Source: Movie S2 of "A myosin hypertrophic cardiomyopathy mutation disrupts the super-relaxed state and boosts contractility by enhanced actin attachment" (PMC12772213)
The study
The authors compare purified two-headed fragments (heavy meromyosin) of human β-cardiac myosin, wild type and carrying M493I, a relay-helix mutation linked to hypertrophic cardiomyopathy, using gliding assays, kinetics and optical trapping.

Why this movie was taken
It is the mutant sample of an in vitro actin gliding assay; companion movies show wild type and a 50-50 mixture. There are no cells. M493I myosin, made in mouse C2C12 cells, is held on a coverslip by an antibody to a tag on its tail (loaded at 10 µg/mL) and is not itself visible. The white objects are rabbit skeletal actin filaments labelled with rhodamine-phalloidin, in buffer with ATP at 32 °C. Single panel, greyscale; the methods describe background subtraction and smoothing for presentation. The methods give 30 Hz capture, but the time step of this file is not stated and no clock is printed; about 418 of the 499 frames are distinct, so some repeat. Scale bar 10 µm.

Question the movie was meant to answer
How do actin filaments behave on a surface coated only with M493I myosin, and if they move, how fast and how steadily?

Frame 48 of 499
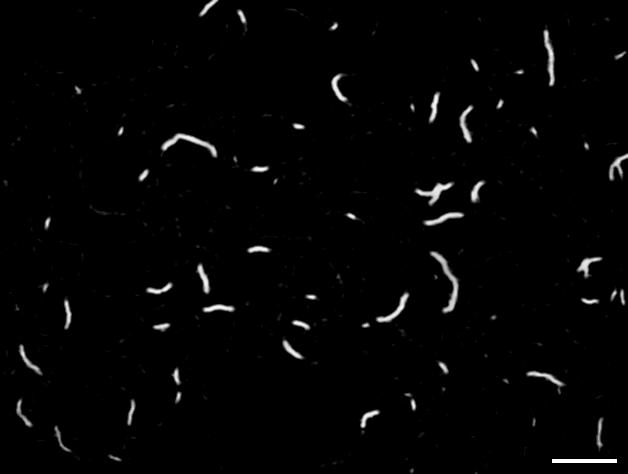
The system is a stripped-down cardiac motor. Two-headed fragments of human β-cardiac myosin carrying M493I are tethered by their tails to glass, and phalloidin-stabilised actin filaments, the only visible part, lie across their heads. Each head binds actin, releases phosphate and swings its lever arm, then releases ADP and stays attached until a new ATP frees it. Because the heads are anchored, the actin moves instead, pointed end leading. When many heads share a filament, speed depends roughly on stroke size divided by time strongly attached, although drag from poorly active heads can also slow it. The relay helix links the nucleotide site to the converter and lever arm, so M493I could plausibly alter the stroke, the attachment time or both. The movie tests the combined outcome.

At this moment, dozens of filaments are captured on the surface, from about 1 µm fragments to two long ones of about 10 and 11.5 µm. They lie in sharp focus along their lengths, as expected if heads hold them at several points. Their bends could record curved gliding paths or simply how they landed, and the branched shapes are probably crossing filaments, since nothing here should branch actin. A single frame cannot separate active gliding from static binding; displacement along each filament's own axis will.

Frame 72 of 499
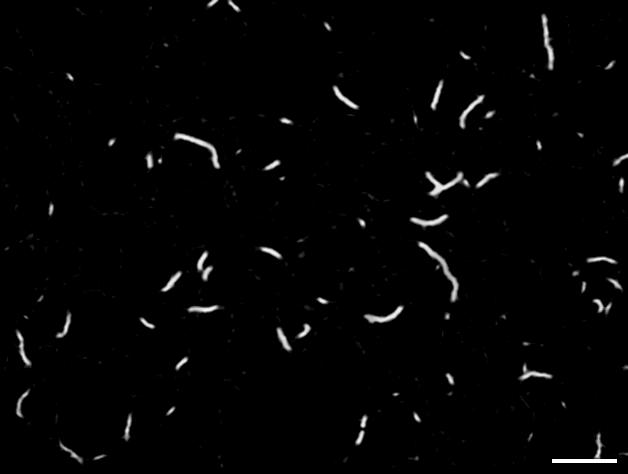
The M493I heads are cycling and moving actin. Nearly every filament I can follow advances along its own axis, many by about 2 to 2.5 µm over these 24 frames. Neighbours head in different directions, which rules out flow or stage drift and fits each filament following its own polarity. The body trails through the path set by its front: the long bent filament has slid around its corner and turned its leading end, so many of the bends are gliding paths.

Filaments from about 1 µm to more than 10 µm cover similar distances without obvious stalls. Probably even short filaments engage enough heads to keep moving, with speed limited by the motor cycle rather than head number. Without a time step, this gives no absolute speed and cannot show whether M493I is slow.

One branched cluster has separated into individual filaments, supporting crossing. Elsewhere, a hooked filament now looks like two pieces in line, but it has not broken: the gap stays at one spot on the glass while the actin slides through it, the front part lengthening as the rear part shortens. This is one filament gliding past a fixed point where its label does not show.

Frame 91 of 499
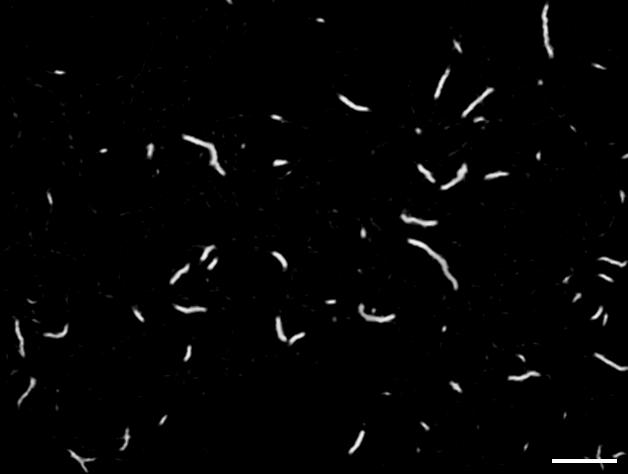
M493I heads keep actin gliding at a nearly steady pace: filaments of very different length advance about 1.5 to 2 µm over these 19 frames, close to the earlier rate per frame, and I see no clear stall. Heads along each filament are probably working asynchronously, so as some detach others hold and push it.

Steering happens at the front. The U-shaped filament near the centre curls its leading end into a hook while the rest still follows the old curve, probably because the free tip bends thermally before the next head captures it.

The former Y-shaped cluster parts into two filaments heading in different directions, and the T-shaped one also separates, while two filaments near the lower left corner now meet, so the branches are crossings.

The hooked filament with the apparent gap has now drawn nearly all of its length past the same fixed spot and shows as one continuous rod, as an intact filament should.

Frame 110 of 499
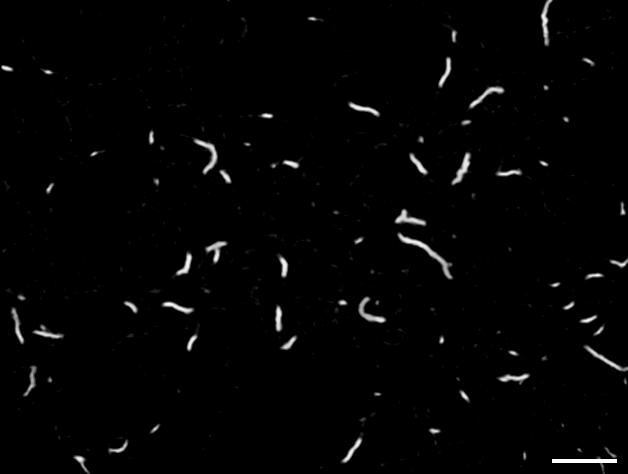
M493I heads keep actin gliding at an almost unchanged pace, about 1.3 to 2 µm over these 19 frames, with no clear stall among the filaments I can follow. Large heart-like loads are absent here, so this steadiness describes nearly unloaded cycling.

The long bent filament in the upper left separates into two at its bend. Its short front piece, about 2 µm, continues along the old heading while the longer rear piece, about 7.5 µm, curves away behind it. The filament had held a length near 10 µm since the movie began, and the pieces add up to almost that, so the motors most likely snapped it where it bent; myosin forces are known to fragment actin in gliding assays [PMC7948409]. Two filaments lined up end to end for that long without a visible joint are less likely, though not excluded.

The U-shaped filament tightens into a C as its body follows the hooked tip, supporting front steering. Two short filaments just left of centre meet as a T, while the V-shaped pair below centre separates, each piece gliding its own way: further contacts between filaments, not branches.

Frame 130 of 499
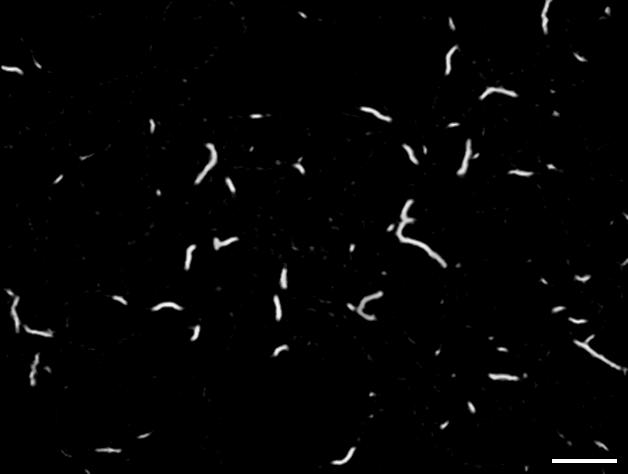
M493I heads carry on driving actin at the same pace, about 1.5 to 2 µm over these 20 frames, again without a sustained stall. Direction belongs to each filament: just left of the C-shaped filament, two nearly vertical filaments approach each other from opposite sides, each moving about 1.6 to 1.8 µm. Heads on one small patch of glass thus support motion both ways, probably because the tail tether lets them swivel to suit whichever actin polarity they bind.

The C-shaped filament completes a U-turn rather than coiling further. Its tip runs outward while its tail withdraws, though a tiny fragment meeting the tip may add to its apparent length.

At the centre, one filament turns sharply and the long filament behind it curves the same way until they touch. A piece just over 1 µm long leaves the sharp bend. It is probably the filament's own broken tip: no fragment was seen to arrive there, and the piece plus the remaining 4.7 µm make up the length the filament had at the start. In the upper left, the probable break products keep diverging as independent filaments.

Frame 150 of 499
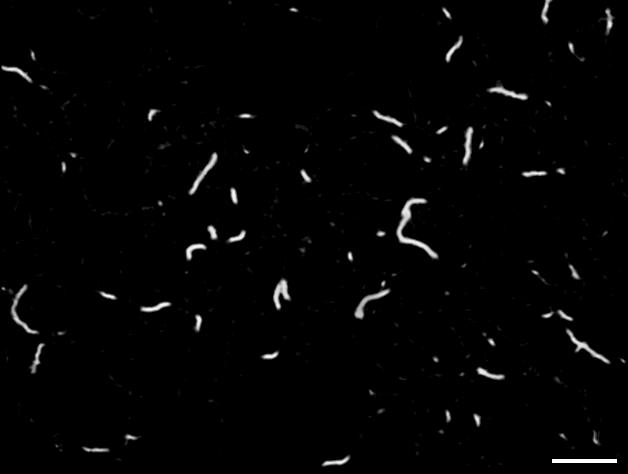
M493I heads drive opposite motion within a strip of glass less than 2 µm wide. The two nearly vertical filaments approaching each other now overlap side by side, each having moved about 1.8 µm without stopping or pushing the other away. That speed matches their neighbours, so a nearby filament of opposite heading apparently causes little drag. Enough heads are probably available to serve both, and no crosslinker is present to lock them together.

At the centre, the spur is gone and the leading and long filaments form one continuous S-shaped line whose tip and tail both advance about 2 µm. This looks like a follower entering the leader's path; end-to-end joining is possible but not shown. The short piece continues away, now clearly independent.

Steering still starts at the front: a short filament left of centre bends its tip nearly 90°, while the hooked filament above it straightens as its rear slides through the old curve. The T-shaped pair separates, confirming another crossing.

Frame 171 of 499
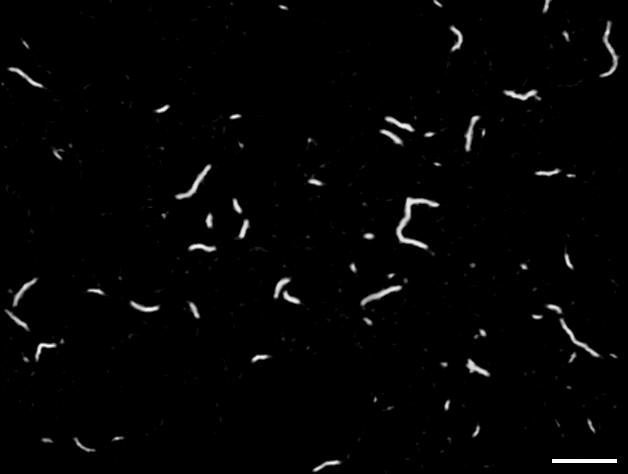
M493I heads carry the two opposing filaments past each other without catching: the side-by-side pair now parts at its usual speed, supporting little drag between them. Most filaments still advance about 1.5 to 2 µm over these 21 frames, with no sustained stall.

One apparent burst is probably not faster motor work. Near the upper right edge, a filament's visible front extends about 6 µm while its rear withdraws only about 1.5 µm. Since the actin is phalloidin-stabilised and no monomer is supplied, polymerisation is unlikely; successive heads are probably capturing a front section that had been out of focus in solution.

At the left edge, a long curved line parts at its bend into two filaments. They had been separate until a follower ran into a leader's rear only some 30 frames ago, so this is the follower leaving the leader's path on its own heading, not a break. The central S-shaped line stays continuous, both ends moving about 2 µm, so it still cannot reveal whether two filaments have joined or merely align.

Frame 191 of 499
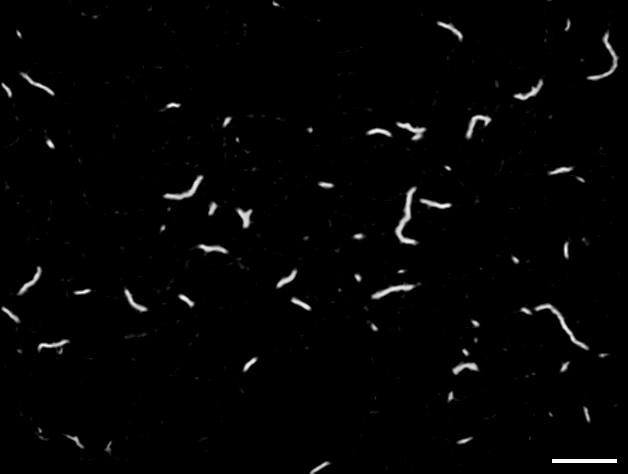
M493I heads resolve the central S-shaped line: it was two filaments in contact. The front filament keeps gliding along its heading, while the one behind pushes its tip straight past the bend instead of following the turn. Each advances about 2 µm, and the front piece's length scarcely changes. That fits a follower briefly touching the leader's rear and argues against durable end-to-end joining, so motors apparently steer each tip independently.

The upper-right filament's front now advances about 2 µm and its rear about 1.5 µm. The earlier rapid extension has not continued, which supports capture of an out-of-focus section over growth.

Elsewhere the pace stays near 1.5 to 2 µm over these 20 frames, with no clear stall. Left of centre, two short filaments gliding toward each other meet as a Y, while the adjacent pair below them separates. Above the central line, two neighbouring parallel filaments slide in opposite directions, again showing that actin polarity, not the surface, sets direction.

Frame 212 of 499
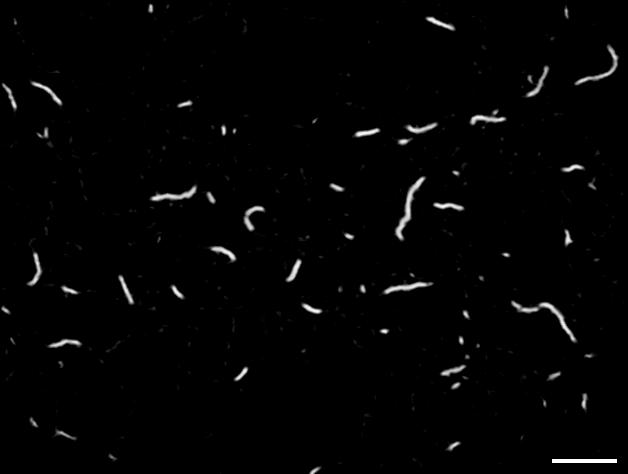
M493I heads keep the same pace, moving most filaments about 2 µm over these 21 frames with no sustained stall. The central pair is now fully apart: the front filament glides off, while its former follower has drawn its hooked rear around the corner by about as much as its tip advances. This confirms a passing contact, and the near-equal movement of the two ends fits actin sliding at constant length.

The long filament at lower right shows why tip position alone can mislead. Its visible front jumps about 3.5 µm while its rear advances just over 2 µm, because a small fragment that lay just ahead joins the line. The short section behind that fragment is also a separate filament, which the long one had caught up with, so this is a file of filaments end to end rather than a burst of motor speed.

The Y left of centre becomes a C as its two members slide through each other, one emerging below and the other curving out above. A faint gap at the bend shows that only their rears still meet. Above the central filament, two touching filaments separate in opposite directions, each still following its own polarity.

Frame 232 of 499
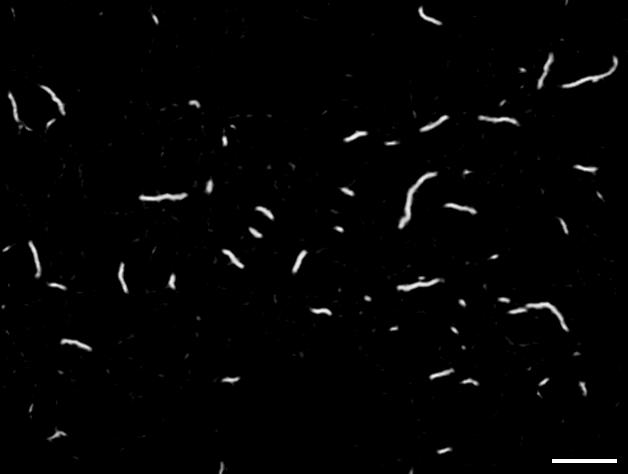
M493I heads finish separating the C left of centre, whose two filaments have opposite polarities. It comes apart at its bend, and both pieces glide away from that point, each tip advancing nearly 2 µm. The pieces of one broken filament would share a polarity and keep moving the same way along its contour, so their opposite travel argues against breakage. Two filaments whose rears met in passing explain it.

At lower right, the file of filaments loosens. The small fragment leaves the front, advancing about 2 µm, and a gap opens for a time behind the next short filament, while the long filament's rear moves a similar distance. This confirms brief end-to-end contact rather than the burst of speed the earlier jump might have suggested.

Elsewhere, short pieces of 2 to 3 µm and the long central filament alike cover about 1.7 to 2.1 µm in these 20 frames, with no clear stall. Heads still seem plentiful enough that filament length hardly matters, and nothing suggests a population of locked, rigor-like M493I heads strong enough to pin actin.

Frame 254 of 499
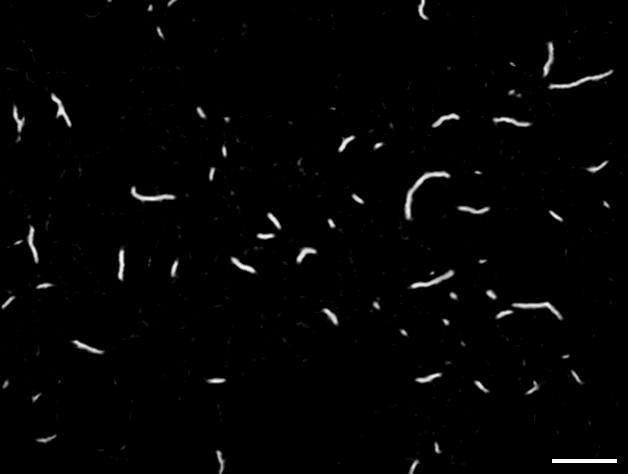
M493I heads keep most filaments gliding about 1.7 to 2.1 µm over these 22 frames, the same pace as before, and turning does not visibly slow them. Left of the long central filament, a short filament bends its tip progressively by more than 45° while its rear follows the old heading, both ends moving about 1.8 µm. The gradual turn suggests small thermal deflections of the free tip, each fixed by the next head, rather than one large bend. A filament farther left also turns its front upward without lagging. The central filament's hooked rear straightens as its body draws it through the old bend.

At lower right, the detached fragment and the long filament now follow separate lines, confirming passing contact. The upper-right filament's two ends each move about 2 µm, further evidence against its earlier extension being growth. In the upper left, a fragment runs into its longer neighbour to form a Y, another probable crossing.

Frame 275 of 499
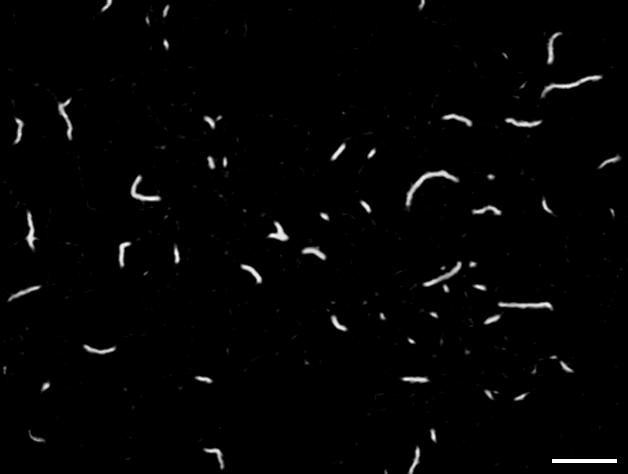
M493I heads bring filament tips together without slowing them. Left of the central filament, two short filaments with converging headings meet as a V and then begin to cross at their tips, while each rear advances about 1.8 µm over these 21 frames. Contact evidently costs little force, probably because an actin tip can slide over or under its neighbour while heads still propel the rest.

At the lower left, two filaments approach end to end and now look like one line, but their outer ends have moved inward, so they are opposed filaments meeting rather than one that has grown. The upper-left Y also proves to be a crossing: the fragment travels one way while its longer neighbour slides the other.

Elsewhere, filaments advance about 1.6 to 2.3 µm without a clear stall. Farther left, a vertical filament turns its front nearly 90°, whereas the long filament at lower right straightens as its rear passes an old bend. Both fit steering at the tip with the body following.

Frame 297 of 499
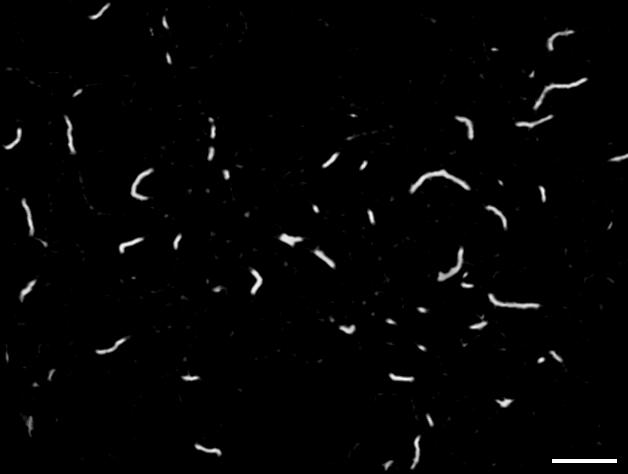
M493I heads move two opposed filaments straight through each other. The end-to-end pair at the lower left shortens from about 5 µm to just under 3 µm as one filament slides over or alongside the other, then starts to lengthen again as their tips emerge. This supports two opposed filaments rather than one that had grown. The crossed V left of the central filament has also collapsed into a compact overlap, though its members have not yet parted.

Elsewhere the pace holds: both ends of the long central filament advance about 2.2 µm over these 22 frames, as do those of the much shorter C-shaped filament at left. Several tips bend, notably that of the long filament at lower right, without their rears lagging, so steering still costs little speed.

The upper-left Y is now two well-separated filaments. At the left edge, a small fragment that had looked like a side branch crosses a vertical filament and comes free on its far side while the filament glides on, and two short filaments meet at the lower right. Contacts remain transient, with no clear stall.

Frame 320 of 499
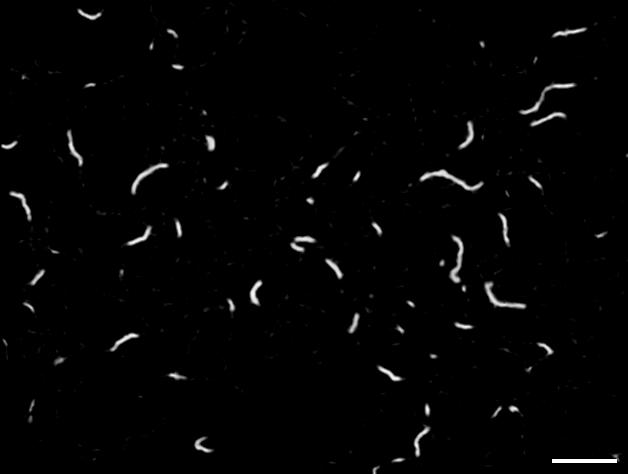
M493I heads carry several opposed or crossing filaments through contact and out the other side. The end-to-end pair at the lower left has now passed, its members separating along opposite headings, and the compact overlap left of the central filament opens into two filaments whose rears part last. The short pair that met at the lower right also separates. Meanwhile, in the left half, two nearly vertical filaments in line close on each other and shrink from a combined span of about 6.5 µm to 2 µm, which fits opposed filaments beginning to overlap.

The pace holds at roughly 2 to 2.4 µm over these 23 frames, including both ends of the long central filament, with no clear stall. Near the bottom, a filament turns its tip back through a hairpin only about 1 µm in radius. Phalloidin-actin is known to be much stiffer than that, so thermal bending may start the turn, but heads probably hold and push the filament into it.

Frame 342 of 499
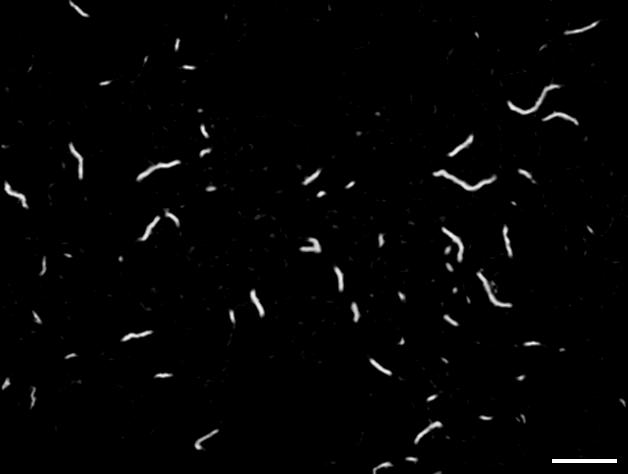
M493I heads drive the filament near the bottom through its hairpin without slowing. Its tip now runs back out while its rear withdraws around the bend, each by about 2 µm, so contour length holds. From actin's known stiffness, I estimate such a half-circle costs roughly 30 kT, too much for a single thermal fluctuation but only about one or two ATPs' worth of energy, which supports heads holding and pushing the bend.

The two in-line filaments in the left half have slid through each other. Their overlap opens into two pieces heading opposite ways, confirming opposed polarity.

Between the central filament and the L-shaped one below it, the hooked rear of a filament turns out to be a separate piece about 1 µm long. It had run into that filament's rear shortly before frame 320, and now drops off and follows slightly to one side, so this is a follower rather than a fragment broken from the rear.

Elsewhere most filaments advance about 2 to 2.3 µm over these 22 frames, including antiparallel neighbours at the upper right, with no clear stall.

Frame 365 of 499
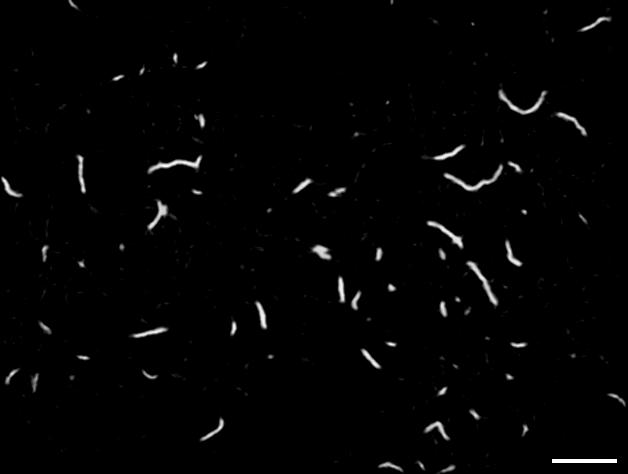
M493I heads bring the hairpin test to its end: the filament near the bottom has drawn its rear out of the tight bend and now lies nearly straight, its tip already turning again. The bend therefore followed the path and left no visible break or lasting kink. Another filament at lower right now swings its front through roughly 100° while its rear still advances about 2.3 µm, so sharp turning again costs little speed.

The pace stays at about 1.9 to 2.4 µm over these 23 frames, still close to the earliest rate per frame, with no sign of motor run-down or ATP shortage. The L-shaped filament straightens as its rear clears the corner.

Left of the central filaments, the two short filaments that had crossed and parted are in contact again. The upper one had turned its tip across the lower one's path, making a hook, and both now overlap in a compact patch. The patch has shifted about 1.5 µm, so it is not pinned. Nearby, a short filament runs into a longer one's flank, and both keep moving, another contact without a stall.

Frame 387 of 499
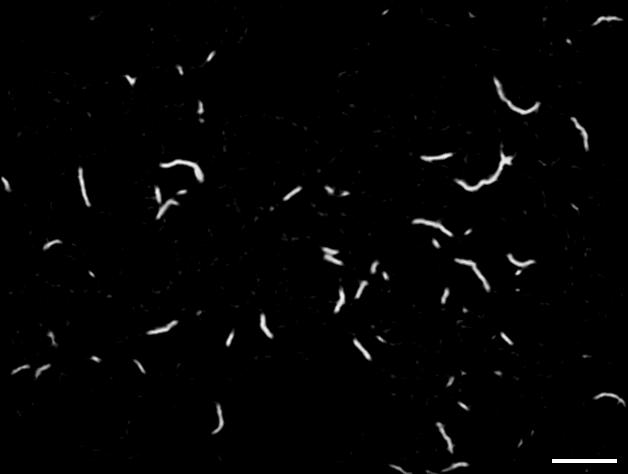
M493I heads open the compact patch left of the central filaments into two short, nearly parallel segments. Both have shifted the same way by roughly 1.5 to 2 µm, favouring neighbouring filaments with similar headings. In a single filament gliding around a tight fold, the two arms should travel in opposite directions. Just above, a pair of fragments merges into one spot and reopens as two, probably opposed fragments sliding past each other.

The branch at the rear of the upper central filament also proves separate: the small fragment leaves one way while the filament continues the other. At the upper right, a fragment meets the long curved filament's tip, first like a hooked extension, then like a crossing, while that filament's rear keeps advancing about 1.9 µm.

The U-shaped filament's two ends each move about 2.1 µm, and the sharply bent one near the bottom right has straightened. With most filaments covering 1.9 to 2.4 µm in these 22 frames, neither contacts nor turns cause a clear stall.

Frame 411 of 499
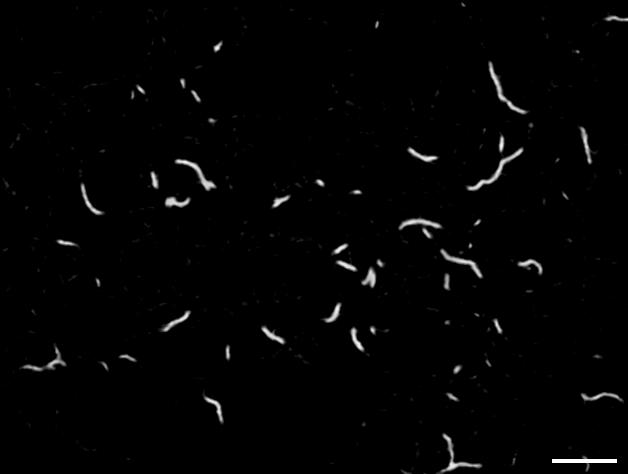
M493I heads confirm that the two nearly parallel segments left of the central filaments are separate. Both advance about 2 µm with the same heading, but the upper one turns its tip away while the lower runs straight, so they diverge. Each tip samples its own next heads, and nothing ties the actins together.

At the upper right, the fragment clears the long curved filament's tip and leaves on its own heading. The long filament's front and rear each move about 2 µm, confirming a crossing. Just below the parallel pair, two short filaments approach nearly head-on and now overlap in a compact, wedge-shaped patch. From earlier encounters, they will probably slide past each other, but they have not parted yet. New contacts also form among three filaments at the lower left and as a T near the bottom.

The U-shaped filament straightens as its rear withdraws around the bend. Most filaments cover about 1.9 to 2.6 µm in these 24 frames, the same rate per frame, with no clear stall.

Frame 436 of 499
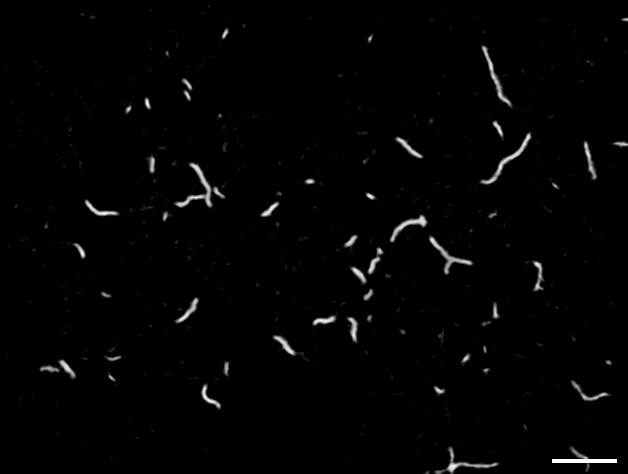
M493I heads complete the predicted pass. The wedge-shaped overlap below the parallel pair draws out into two filaments in line and then opens, one travelling up and the other down by a little over 2 µm each, so it was two opposed filaments sliding through each other. At the lower left, one of the three filaments is now on its own, while the other two have come to lie side by side as one thicker rod, about as bright as both together.

New contacts cost as little. A short filament reaches the flank of the L-shaped filament, making a Y, yet that filament's front and rear both advance about 2.5 µm. Just above it, a fragment runs into the rear of the arched filament, which keeps gliding. The T near the bottom is probably a crossing: the upright filament slides down over or under the crossbar toward the edge of the field, so its upper arm shortens, while the crossbar lengthens because more of its own body follows in from outside the view.

Most filaments cover about 2.2 to 2.6 µm in these 25 frames, still near 0.1 µm per frame. The heads thus show no run-down, although without a time step this cannot say whether M493I is slower than wild type.

